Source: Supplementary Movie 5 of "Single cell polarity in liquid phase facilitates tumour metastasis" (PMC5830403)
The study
The authors ask how tumour cells are organised when they are detached from a substrate, using cultured tumour cell lines, patient samples and mouse models, and test whether this organisation matters for adhesion, transmigration and metastasis.

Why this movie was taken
It is part of the basic description of cells passing from the attached to the detached state. One human SkMel2 melanoma cell stably expressing ezrin-GFP is followed during detachment. Cells were grown on a chamber slide to 70-80% confluence; Versene/EDTA, which detaches cells, was added at the microscope and acquisition started immediately. Grey level shows GFP fluorescence, reporting where ezrin, a protein linking plasma membrane and actin cytoskeleton, is located. Single panel, widefield fluorescence, 20x objective; parts of other cells may be in view. One image every 30 s, 87 frames; printed clock in mm:ss, from 00:00 to 43:00. Scale bar 10 µm.

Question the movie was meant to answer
How do the shape of the cell and the distribution of ezrin change, if at all, during detachment, and where and when?

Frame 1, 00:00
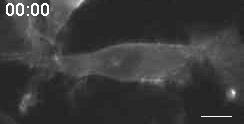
This melanoma cell is still spread and anchored, its body held in a spindle about 40 µm long and 12 µm wide by a balance between adhesion and actomyosin tension. One end tapers into a process that meets neighbouring cells; the other runs into a thin, fan-like region, probably a lamella, although its border with any neighbour is unclear.

Ezrin is known to switch between a folded cytosolic form and an open form, favoured by PIP2 binding and phosphorylation, that ties membrane proteins to cortical actin. Both pools are probably present here: ezrin-GFP is diffuse through the cytoplasm, dimmer over what is probably the nucleus, and forms a thin rim along the cell's long sides. A short stretch of one side is richer in ezrin, perhaps a ruffle or a cluster of microvilli, but neither end of the body carries a dominant cap. In widefield, thicker or folded regions also look brighter, so these differences need not all be ezrin recruitment.

EDTA has just been added. It chelates the Ca²⁺ and Mg²⁺ that cadherins and integrins need, so anchorage should weaken while cortical tension persists. The test is whether the cell simply rounds up with ezrin spread evenly, or whether ezrin becomes concentrated in one part of the cortex, and when relative to retraction.

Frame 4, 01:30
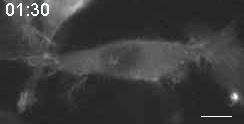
The cell is beginning to lose its peripheral anchorage while its ends remain tethered. The indented flanks near the tapered process straighten, so the spindle becomes fuller with little shortening. Adhesions probably yield first at the thin margins, letting cortical tension and internal pressure smooth the outline. The small skirt beside the process has thinned into separate strands, and the fan-like end has become ragged and streaked, as expected of retraction fibres left on the substrate when membrane withdraws.

At the junction with the neighbours, the ezrin-rich spot shifts about 3 µm away from the body and fine strands now span the contact. Loss of Ca²⁺-dependent adhesion could loosen this contact, although the neighbours' own retraction may be pulling on it.

Ezrin has not gathered at either end. The ezrin-rich stretch on one flank shortens and the opposite rim softens, while the cytoplasm brightens slightly around the nucleus. Thickening or a focus shift could explain this, so it is not evidence of ezrin release from the cortex. Shape is therefore changing before any clear ezrin polarity.

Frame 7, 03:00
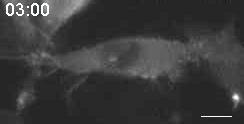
The cell is still tethered at both ends and is loosening along its margins rather than rounding. The body stays a spindle of nearly the same length and width. The flank nearest the ezrin-rich stretch draws in by about 1 µm while the opposite flank bows out slightly, so the body has shifted sideways more than it has contracted. Fine strands project from the drawn-in flank, and the forked strand near the tapered process persists. These are probably retraction fibres, still held by residual adhesions as the cortex pulls inward.

At the fan-like end, the body's edge is now marked off by puncta and short strands while the fan stays in place, so the fan could be membrane left behind or part of a neighbour.

Ezrin is becoming patchier, not polarised. The flank stretch breaks into beads, and the irregular figure over the nuclear region condenses into a compact spot, perhaps a dorsal fold or microvillus cluster. Membrane folding could brighten both without new ezrin recruitment.

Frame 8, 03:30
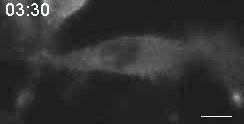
The cell remains anchored at both ends and has not begun to round up. Its spindle keeps nearly the same length and width, the tapered process still reaches the neighbours, and the nuclear region stays dimmer than the cytoplasm around it.

The apparent loss of ezrin from the beaded flank and the compact spot over the nuclear region is not good evidence that ezrin has left the cortex. Neighbouring processes and the separate bright spots away from the body blur and dim in the same 30 s, so a focus shift is the simplest explanation. The thin strands beside the tapered process also fade, but they could still be attached.

Ezrin shows no cap at either end. Cytoplasm on the tapered side of the nucleus stands out slightly more, perhaps because that region is thickening, but the focus change could produce this too. EDTA has therefore caused no resolvable new retraction or ezrin polarity in this interval.

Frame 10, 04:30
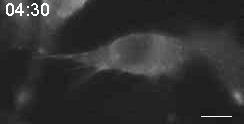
The cell now begins to round, and it does so from one end. Little changes until 04:00; then, within about 30 s, the broad taper toward the neighbours collapses into a narrow cone drawn out into a thin, straight strand. Cytoplasm and membrane have probably been pulled into the body by cortical tension once many adhesions under the taper gave way. The body becomes a blunt ovoid, about 23 by 13 µm, with little widening. The strand still reaches the neighbour contact, and finer strands splay from the cone, including the oblique one beside the taper, so this strand had stayed attached when it faded earlier. These look like retraction fibres under tension. The opposite end hardly moves.

Ezrin-GFP outlines the body more clearly and brightens where the oblique strand joins it, probably because membrane is bunched there. Sharper focus contributes to both, and no cap is visible: retraction is asymmetric before ezrin is clearly polarised.

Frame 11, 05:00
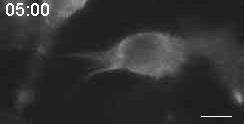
The cell is rounding quickly from the tapered end, and its tether to the neighbours appears to have let go. Over 30 s the body's tapered-side edge moves in by 2-3 µm while the opposite end stays put, and the body widens by about 1 µm to roughly 21 by 15 µm. The long strand, which reached the neighbour contact, now fades out several micrometres short of it, leaving the contact's bright spot behind. The oblique strand has shortened and curves instead of running straight, so it has probably lost its distal anchor and tension. Breakage or release would both fit, although thinning below detection could exaggerate the main strand's retreat.

Ezrin-GFP now marks a clearer rim around the body, brightest and beaded where the cone joins it. Membrane from the collapsing taper is probably being packed there into folds or microvilli, which ezrin would line. This is a first hint of asymmetry on the retracting side, but overlapping membrane could produce it without new recruitment, and the opposite flank remains bright too, so it is not yet a pole.

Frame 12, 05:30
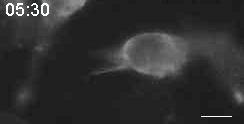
The cell keeps rounding from the side that let go, more slowly than before. Its retracting edge moves in by about 1.5 µm and closes into a smooth convex arc, leaving an ovoid of roughly 20 by 14-15 µm, while the end next to the fan barely moves. The main strand collapses from a long process to a faint, broad stub, losing about 10 µm of visible length. It has probably recoiled toward the body or lifted out of focus after losing its anchor.

The oblique strand is straight again and resolves into two fine fibres, with its tip displaced only about 1 µm as the body withdraws. My reading that it had lost its distal anchor now looks doubtful: some residual adhesion probably still holds it taut.

The ezrin beads at the cone's base give way to a more continuous bright arc along the retracting edge. This fits ezrin lining a newly consolidated cortex, but an edge seen more side-on would also brighten. The lower flank is similarly bright, so ezrin still shows no exclusive pole.

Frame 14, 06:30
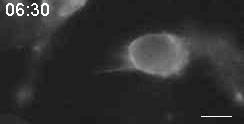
The cell is still rounding, and the end facing the fan is now separating too. The formerly tapered edge draws in by about another 1.5 µm while the fan-side edge holds or shifts outward slightly, leaving a body of roughly 19 by 14 µm. The main strand's stub fades to a faint halo, probably as its remaining membrane is absorbed or lifts out of focus. The oblique strand stays straight, though its visible tip draws back by 1-2 µm, so residual adhesion probably still holds it. The fan dims beside the body, exposing a distinct body edge. This fits weakening attachment there, but the fan could still belong to a neighbour.

Ezrin-GFP now traces a nearly complete rim, with a broader band forming on the fan-facing side between the dim interior and the ragged outer edge. Folded membrane or microvilli gathering there could explain it, as could a sloping surface seen in projection. The retracting edge and lower flank remain bright, so the cortex is better outlined but not clearly polarised.

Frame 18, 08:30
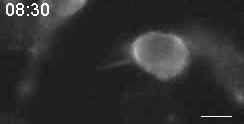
The cell continues to round, shortening and widening by about the same small amount. Its length falls from about 19 to 18 µm and its width grows from 14 to 15 µm, as expected when cortical tension acts on a body with little lateral anchorage. The fan-side edge is beaded at 07:00, then smooths, so loose folds there are probably being absorbed or compacted. The fan itself stays in place, consistent with abandoned membrane or a neighbour.

From 07:30 the lower flank swells into a blunt bulge with a concave shoulder and no sharp ezrin rim. A slow bleb, where pressure pushes out weakly supported membrane, would fit, but so would displaced cytoplasm or folded membrane seen obliquely. The oblique strand tilts as the body moves while its tip stays nearly fixed, so it probably remains anchored.

Ezrin-GFP now stands out in two arcs, along the formerly tapered edge and on the opposite shoulder. The first is about 6 µm long and only slightly the brighter. The cortex is uneven, but two opposing arcs do not make a single pole.

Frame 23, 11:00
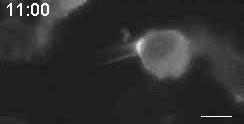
The cell now becomes polarised: ezrin gathers into one cap on the formerly tapered side, while the cell is nearly round (about 17 by 16 µm by 11:00) but still tethered. The change is fast: between 08:30 and 09:30 the long arc there shortens from about 6 to 4.5-5 µm and its ezrin signal nearly doubles, with smaller gains afterwards. The opposite shoulder's arc fades mainly after 09:30, once the cap already dominates. The two opposing arcs were thus a transitional state. Focus alone would hardly brighten one edge while dimming the other, though the cell tilting could contribute.

The cap sits where the retraction fibres converge. Cortical flow may be sweeping ezrin-bound membrane there, or retrieved membrane may be packing into folds that recruit ezrin; the movie cannot separate these. The oblique fibre bends around 10:00-10:30 and its clearly visible tip recedes by about 2 µm, so its anchorage is probably weakening.

The lower bulge merges into a broader flank, favouring displaced cytoplasm over a bleb. The dim, probably nuclear region lies nearer the cap, with cytoplasm filling the far side. It has lain toward this side since the taper collapsed onto it, so this offset predates the cap. A neighbour's process also withdraws abruptly by 11:00.

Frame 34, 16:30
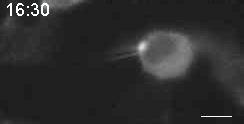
The cell has nearly stopped rounding, but its ezrin pole persists and tightens. The body stays about 17-18 by 15-16 µm and shifts roughly 1 µm away from the fibres. The cap goes with it, condensing from a crescent of about 4.5 µm to about 3.5 µm by 12:00, when its centre is brightest, and then more slowly to a spot of about 3 µm. Its total signal falls by about a third after 11:00, so some ezrin may leave, or the cap may turn out of view, as it compacts. Lasting over five minutes after most rounding ended, the pole is unlikely to be only a fleeting fold from retraction. Ezrin tethering to actin probably helps keep this membrane gathered, though densely packed membrane would look similar.

The fibres still converge at the cap. They fade and swing to a shallower angle, but their visible length hardly changes, so residual anchorage probably remains and may still help position the pole.

The dim, probably nuclear region becomes more distinct beside the cap, with cytoplasm as a crescent opposite: the interior is asymmetric too, although rolling could contribute. The neighbour's process collapses by 12:00 into a bright knob that fades by 14:30, unlike this cell's lasting cap, though focus may contribute.

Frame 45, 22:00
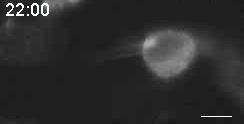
The cell keeps its single ezrin pole, but the cap loosens and moves off the place where the fibres attach. The body stays about 17 by 15-16 µm and is still flattened on the flank beside the cap, so it is not yet round. From about 18:00 the compact spot dims and stretches into an oblique patch about 4 µm long. By 22:00 it lies about 1 µm inside the outline, with the main fibre meeting the body clearly below it. The cell probably rolls or tilts as its tethers slacken, turning the cap partly onto a face seen from above. Slow drift or spreading of the cap within the cortex would also fit. Its total signal falls by about a third while the rest of the cell stays as bright, so general bleaching is not the cause, but local focus or some loss of ezrin could add to the dimming.

This separation weakens my suggestion that residual anchorage positions the pole, though it may have set the site. The fibres fade as the body moves about 1 µm away, mostly after 20:30, which fits a weakening hold, yet they remain visible at nearly the same reach.

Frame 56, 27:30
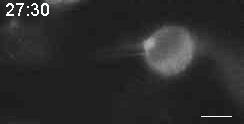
The cell becomes nearly circular and keeps its ezrin pole. The body goes from about 17 by 15-16 µm to 16-17 by 15 µm: the flattened flank beside the cap bows out by about 1.5 µm, mostly by 24:30, and the blunt point on the lower flank smooths after 25:00. Cortical tension is probably evening out the remaining curvature.

The ezrin cap returns to the edge and shortens from about 4 to 3 µm by 25:00-25:30, brightening only a little and staying well short of its peak near 12:00. The recovery does not last: by 27:30 the cap is again about 4 µm long and as dim at its centre as at 22:00, while bulging slightly beyond the outline. Its total signal stays about level, so this looks like the same ezrin-rich patch being compacted and spread, or turned edge-on and face-on, rather than dispersing. Clustered microvilli or folds would explain the bulge. The dim, probably nuclear region remains beside the cap, with cytoplasm opposite, so the internal asymmetry persists.

A thin, straight fibre still meets the body just below the cap, and a fainter one runs to the cap itself. Their visibility at 27:30 weakens my reading that the tethers were giving way: the cell is nearly round and polarised, but probably still tethered.

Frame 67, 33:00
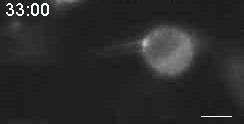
The cell holds its ezrin pole without much further rounding, staying about 16 µm across, so the polarity now outlasts the shape change that accompanied its formation. The pole is not static. By 28:30-29:00 the cap moves about 2 µm along the cortex toward the fibre base while its centre and total signal brighten, then it drifts back by 33:00. As it returns it narrows from a patch of roughly 4 by 2.5 µm to a spot of about 2 µm at the edge, and its total signal falls to about a third of the 29:00 value. Simple compaction would conserve the signal, so the cap is probably turning edge-on or leaving focus, or releasing some ezrin. No second pole lasts.

Retraction fibres still reach the cap, and the most visible one now runs obliquely into it, while the fibre just below fades. This again links the cap with residual tethers, weakening my 22:00 inference from their separation, though neither frame shows that tension maintains the pole.

On the opposite side, the blurred fan pulls away from the cell, mainly from 27:30 to 31:00, leaving only a faint haze. Its withdrawal favours a retracting neighbour over abandoned membrane. The dim, probably nuclear region stays beside the cap, with cytoplasm opposite.

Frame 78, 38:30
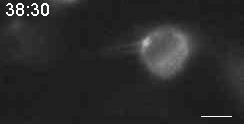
The cell keeps its single ezrin pole while its shape departs a little from a sphere and its body creeps back toward the fibres. Its width falls from about 16 to 15 µm and its length grows to about 17 µm. The flank beside the cap flattens from about 35:00, and the opposite lower end becomes bluntly pointed by 37:30-38:30. Local differences in cortical tension or residual adhesion beneath the cell could reshape it, but a tilt of a slightly uneven body would look similar. The body's centre moves roughly 1 µm toward the side bearing the cap and fibres while the neighbour stays put. Tension in remaining tethers would pull it that way, although a small roll or drift in the liquid would too.

The ezrin cap stays on the same side without dispersing. It is smallest and faintest overall at 34:00-36:00, then broadens from a thin edge spot into an oblique patch about 3 µm long, just inside the outline, and regains signal, probably as membrane folds or microvilli turn partly face-on. The dim, probably nuclear region shifts slightly away from the pointed end, which also fits a small roll.

Fibres still reach this side, now mostly just below the cap. They fade and reappear, so release is not established, and the pole's persistence after full detachment remains untested.

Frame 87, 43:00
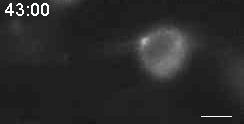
The cell ends the movie still carrying a single ezrin pole, with little further change in shape: it stays about 15 by 16-17 µm, and its pointed lower end becomes slightly blunter. The cap remains on the same shoulder. From an oblique patch about 3 µm long it narrows to a spot of about 2-2.5 µm at the outline, mostly after 40:00, and loses about a third of its signal, probably through a small roll, a focus change or some loss of ezrin. The dim, probably nuclear region still lies beside it, with cytoplasm opposite.

Faint fibres remain on this side, brightening at 39:00 and reaching far out again at 41:30. The body creeps about another 0.5 µm toward them. Some tethering therefore probably persists.

Overall, asymmetric retraction came first, then two ezrin arcs, then one cap that dominated by about 09:30 on the formerly tapered side and lasted over 33 minutes, although its size and brightness rose and fell and its final signal is about 30% of its peak. Stable ezrin-actin linkage could maintain it, but this movie cannot separate recruitment from packed membrane, or show whether the pole survives full release.

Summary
This melanoma cell is held in a spindle by adhesions that resist cortical tension. EDTA removes the divalent cations that integrins and cadherins need, so tension probably wins as anchorage fails. For about 4 min only the margins loosen. Between 04:00 and 04:30 the taper toward the neighbours collapses, leaving strands. The main strand loses visible contact with the neighbours by 05:00, and the cell shortens from about 40 µm to 18 by 15 µm by 08:30.

Ezrin-GFP, first diffuse with a thin rim and one richer flank stretch, outlines the cortex as the cell rounds. It stands out in two opposing arcs at 08:30; within the next minute the arc on the formerly tapered side becomes a dominant cap, and it stands alone by 11:00. The cap is brightest near 12:00, tightens by 16:30, loosens around 22:00 and then fluctuates in size, brightness and exact position, ending at about 30% of its peak signal but still single at 43:00. The cell is nearly circular at 27:30, then slightly elongated. Ezrin-actin linkage probably keeps the cap's membrane gathered. Fibres still reach that side late on, and after 33:00 the body creeps back toward them, so full release is not shown.

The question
The movie answers the descriptive question clearly for this one cell, and the mechanism only partly. Shape changes first: the spindle (00:00) retracts from one end (04:30) and is 18 by 15 µm by 08:30. Ezrin then redistributes from a diffuse pool and thin rim, through two arcs (08:30), to a single pole on the formerly tapered side (dominant by 09:30, alone by 11:00), still present at 22:00 and 43:00. Polarity therefore appears late in rounding and lasts over 33 min. Widefield images cannot separate ezrin recruitment from folded membrane, and a tilting cell changes the cap's apparent shape and brightness. Other work describes both at such poles: strongly folded membrane together with ERM proteins, actin and PIP2 (PMC6744547). With fibres still visible, this movie does not show whether the pole survives free suspension; that review reports that tumour cells in suspension can keep a pole for hours as a remnant of earlier polarity.

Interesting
1. The pole forms on the side that retracted most and still bears fibres. Retraction may set its site, by packing membrane or directing cortical flow. The location is clear, causation uncertain; the cap and fibre base separate at 22:00. Of two other recorded cells (Supplementary Movies 7 and 8), one also gathers ezrin where a long process collapses, within about 4 min, whereas the other already has a bright ezrin patch on that side while spread. Here the early ezrin-rich flank did not become the pole. Severing fibres by laser, or detaching cells from asymmetric micropatterns alongside a membrane-only marker, would test this.

2. Two ezrin arcs become one, but not as a simple exchange: the cap gains most of its signal by 09:30, and the opposite arc fades mainly afterwards, to 10:30. This could reflect competition for ezrin, PIP2 or membrane with a delay, or cortical flow. Confidence is moderate, because tilt could contribute. Fast volumetric imaging with a PIP2 sensor, plus myosin inhibition or phosphorylation-mutant ezrin, could distinguish these.

3. The dim, probably nuclear region sits beside the cap, with cytoplasm opposite. This offset is already present when the taper collapses at 04:30, before the cap exists, so the nucleus probably just stayed near the retracting end rather than being aligned by the pole. In suspended tumour cells nucleus and centrosomes are reported not to align with such poles (PMC6744547). Confidence is low to moderate: the nucleus is unlabelled and this is one cell. Nuclear and centrosome labels in many cells, with microtubule or actin disruption, would test it.

